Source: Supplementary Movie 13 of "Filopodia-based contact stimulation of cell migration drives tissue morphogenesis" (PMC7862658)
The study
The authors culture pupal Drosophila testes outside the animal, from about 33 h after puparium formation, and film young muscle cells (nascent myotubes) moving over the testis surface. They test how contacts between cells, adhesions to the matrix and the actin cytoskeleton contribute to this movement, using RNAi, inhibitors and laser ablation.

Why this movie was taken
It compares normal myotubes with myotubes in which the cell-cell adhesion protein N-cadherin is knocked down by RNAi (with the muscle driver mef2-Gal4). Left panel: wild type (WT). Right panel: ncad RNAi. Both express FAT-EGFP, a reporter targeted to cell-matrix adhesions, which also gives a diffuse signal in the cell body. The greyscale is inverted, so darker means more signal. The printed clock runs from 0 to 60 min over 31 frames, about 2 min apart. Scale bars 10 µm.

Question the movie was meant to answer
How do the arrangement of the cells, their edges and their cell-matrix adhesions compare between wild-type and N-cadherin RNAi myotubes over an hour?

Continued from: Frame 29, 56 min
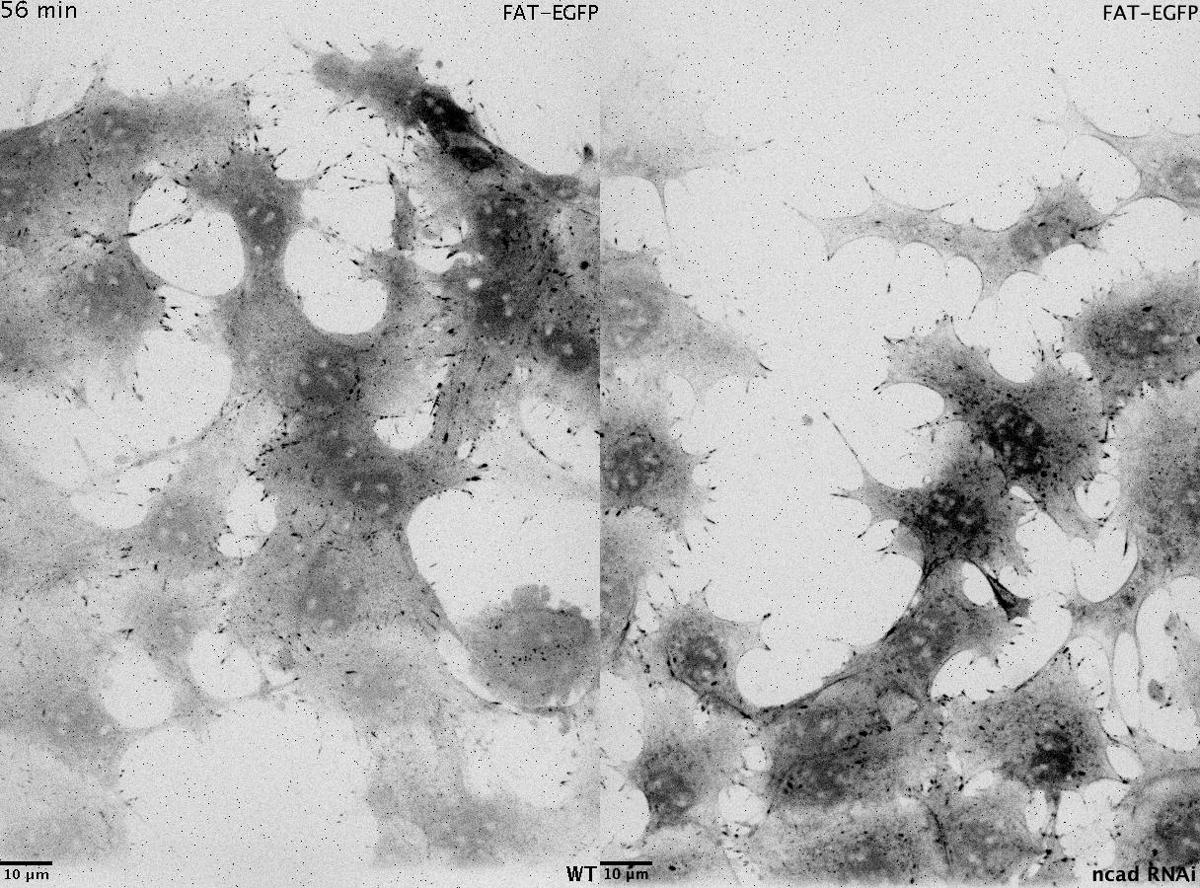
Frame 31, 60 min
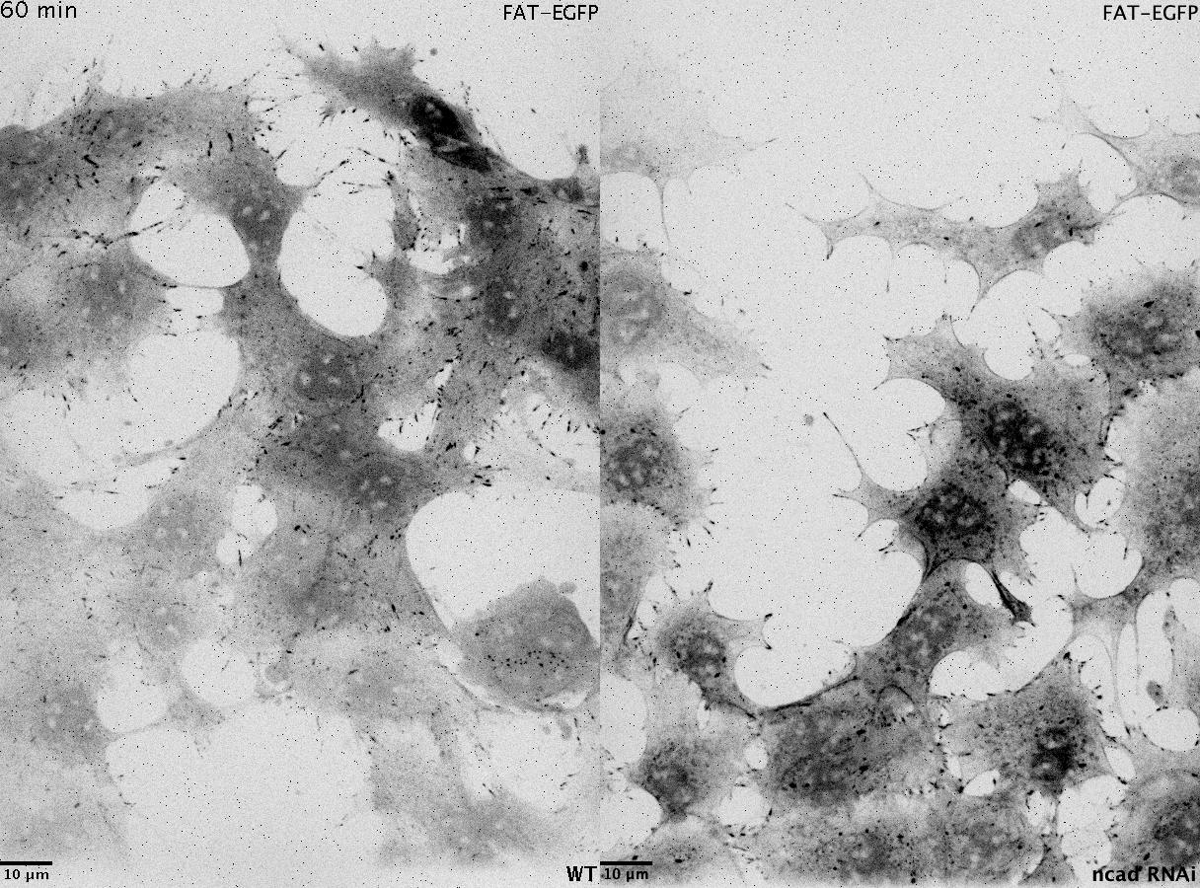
Wild-type myotubes end the hour still trading openings for closures within one connected sheet. The thin strand that crossed the gap between two front cells fades by 58 min and is gone by 60 min, so two openings merge into one hole. Its left rim is smooth, as expected of a taut contractile edge, while spiky adhesions persist opposite. In the central gap, the lamella fills with cytoplasm, although a slit and a small hole remain. To its right, a cell border sprouts a comb of short adhesions facing free space, probably the start of the same gap-closing programme. The peeled cell stays rounded and lobed, and its puncta still support no visible respreading.

N-cadherin-depleted cells change little in these last minutes: the neck holds, inward-curving edges remain, and the bare area is uncrossed. Yet over the whole hour their cell bodies have moved roughly 12 to 23 µm, all with an outward component, and they still form adhesions and local contacts. What they mainly lack is probably not propulsion or direction but broad shared borders: N-cadherin seems to keep individual detachments from leaving large spaces between cells, though this sparser starting field could contribute.

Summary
Nascent myotubes crawl over the testis by extending protrusions that form new matrix adhesions. Contraction, inferred from recoils and taut edges, pulls against these anchors, while N-cadherin links neighbours. The wild-type cells stay a connected network with holes in it. They all but seal one gap by about 22 min, lose one narrow bridge by 28 min, and let one cell peel away, its inner end releasing by 40 min; that cell drifts backward by about 15 µm. The left part of the front moves roughly 24 µm outward over the hour, most of it before 32 min. After 40 min a thin lamella edged with a comb of adhesions crosses most of the central gap. The network is not gap-free, as a large bare space widens toward its rear, mainly in the first half hour.

N-cadherin-depleted cells start more scattered. They lose tails and tethers at 6–30 min, yet the elongated cell meets the rounded cell by about 26 min, before their last tether frees. Protrusion, gripping and contraction persist. Cell bodies move about 12–23 µm outward, against about 17–28 µm for the wild-type bodies that could be followed, excluding the peeled cell. Many margins become inward-curving, and the main bare area is never crossed.

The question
The movie answers this partly. Wild-type cells keep broad connections while moving forward. Depleted cells also move outward, but remain sparser and joined by shorter borders (0, 32, 60 min), and their scattered territory expands little at its outer limit. In earlier work, N-cadherin-depleted myotubes still reached the testis tip, though fewer were present (PMC5769643), so a defect in spacing and cohesion fits better than a failure to migrate. Wild-type margins combine an adhesion-rich front with both smooth and spiky gap edges. Depleted cells begin with adhesions around much of their margins (0, 16 min) and later show more arcs strung between anchored tips (48, 60 min). Adhesions form in both, so N-cadherin is not required for adhesion assembly at this knockdown level. A difference in adhesion number, lifetime or bias toward free edges cannot be judged without tracking, and the reporter signal rises in both panels through the hour, especially in depleted cells. There is one field each, with different starting density and unknown knockdown strength.

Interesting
First, the wild-type central gap closes behind a comb of adhesions (40–56 min), its bare area falling from about 138 to 54 µm². The thin lamella and the comb appear together, so which comes first is open. Losing a neighbour may license gripping there, but I am not confident of the cause. Laser-cutting single contacts while imaging FAT-EGFP and N-cadherin would test it.

Second, the peeled wild-type cell stays rounded and lobed from 40 to 60 min, despite puncta beneath it that were present from the start. Its adhesions may fail to mature, or the cell may be damaged or lifted off. Confidence is low. Imaging in depth with a membrane marker, a viability dye and an integrin or talin reporter would separate these.

Third, depleted cells shift from convex, spiky margins toward scalloped ones. In the pale upper cell, the share of its convex outline that it fills drops from about 0.7 to 0.5, mostly by 16 min, while its spread area does not shrink. The cell is thus redistributing its edge, perhaps as free margins draw taut between fewer anchors, rather than simply contracting. The mechanism is a guess, and sparseness alone could cause it. Imaging actin and myosin, partly inhibiting Rho kinase, and comparing wild-type cells at matched density would help.

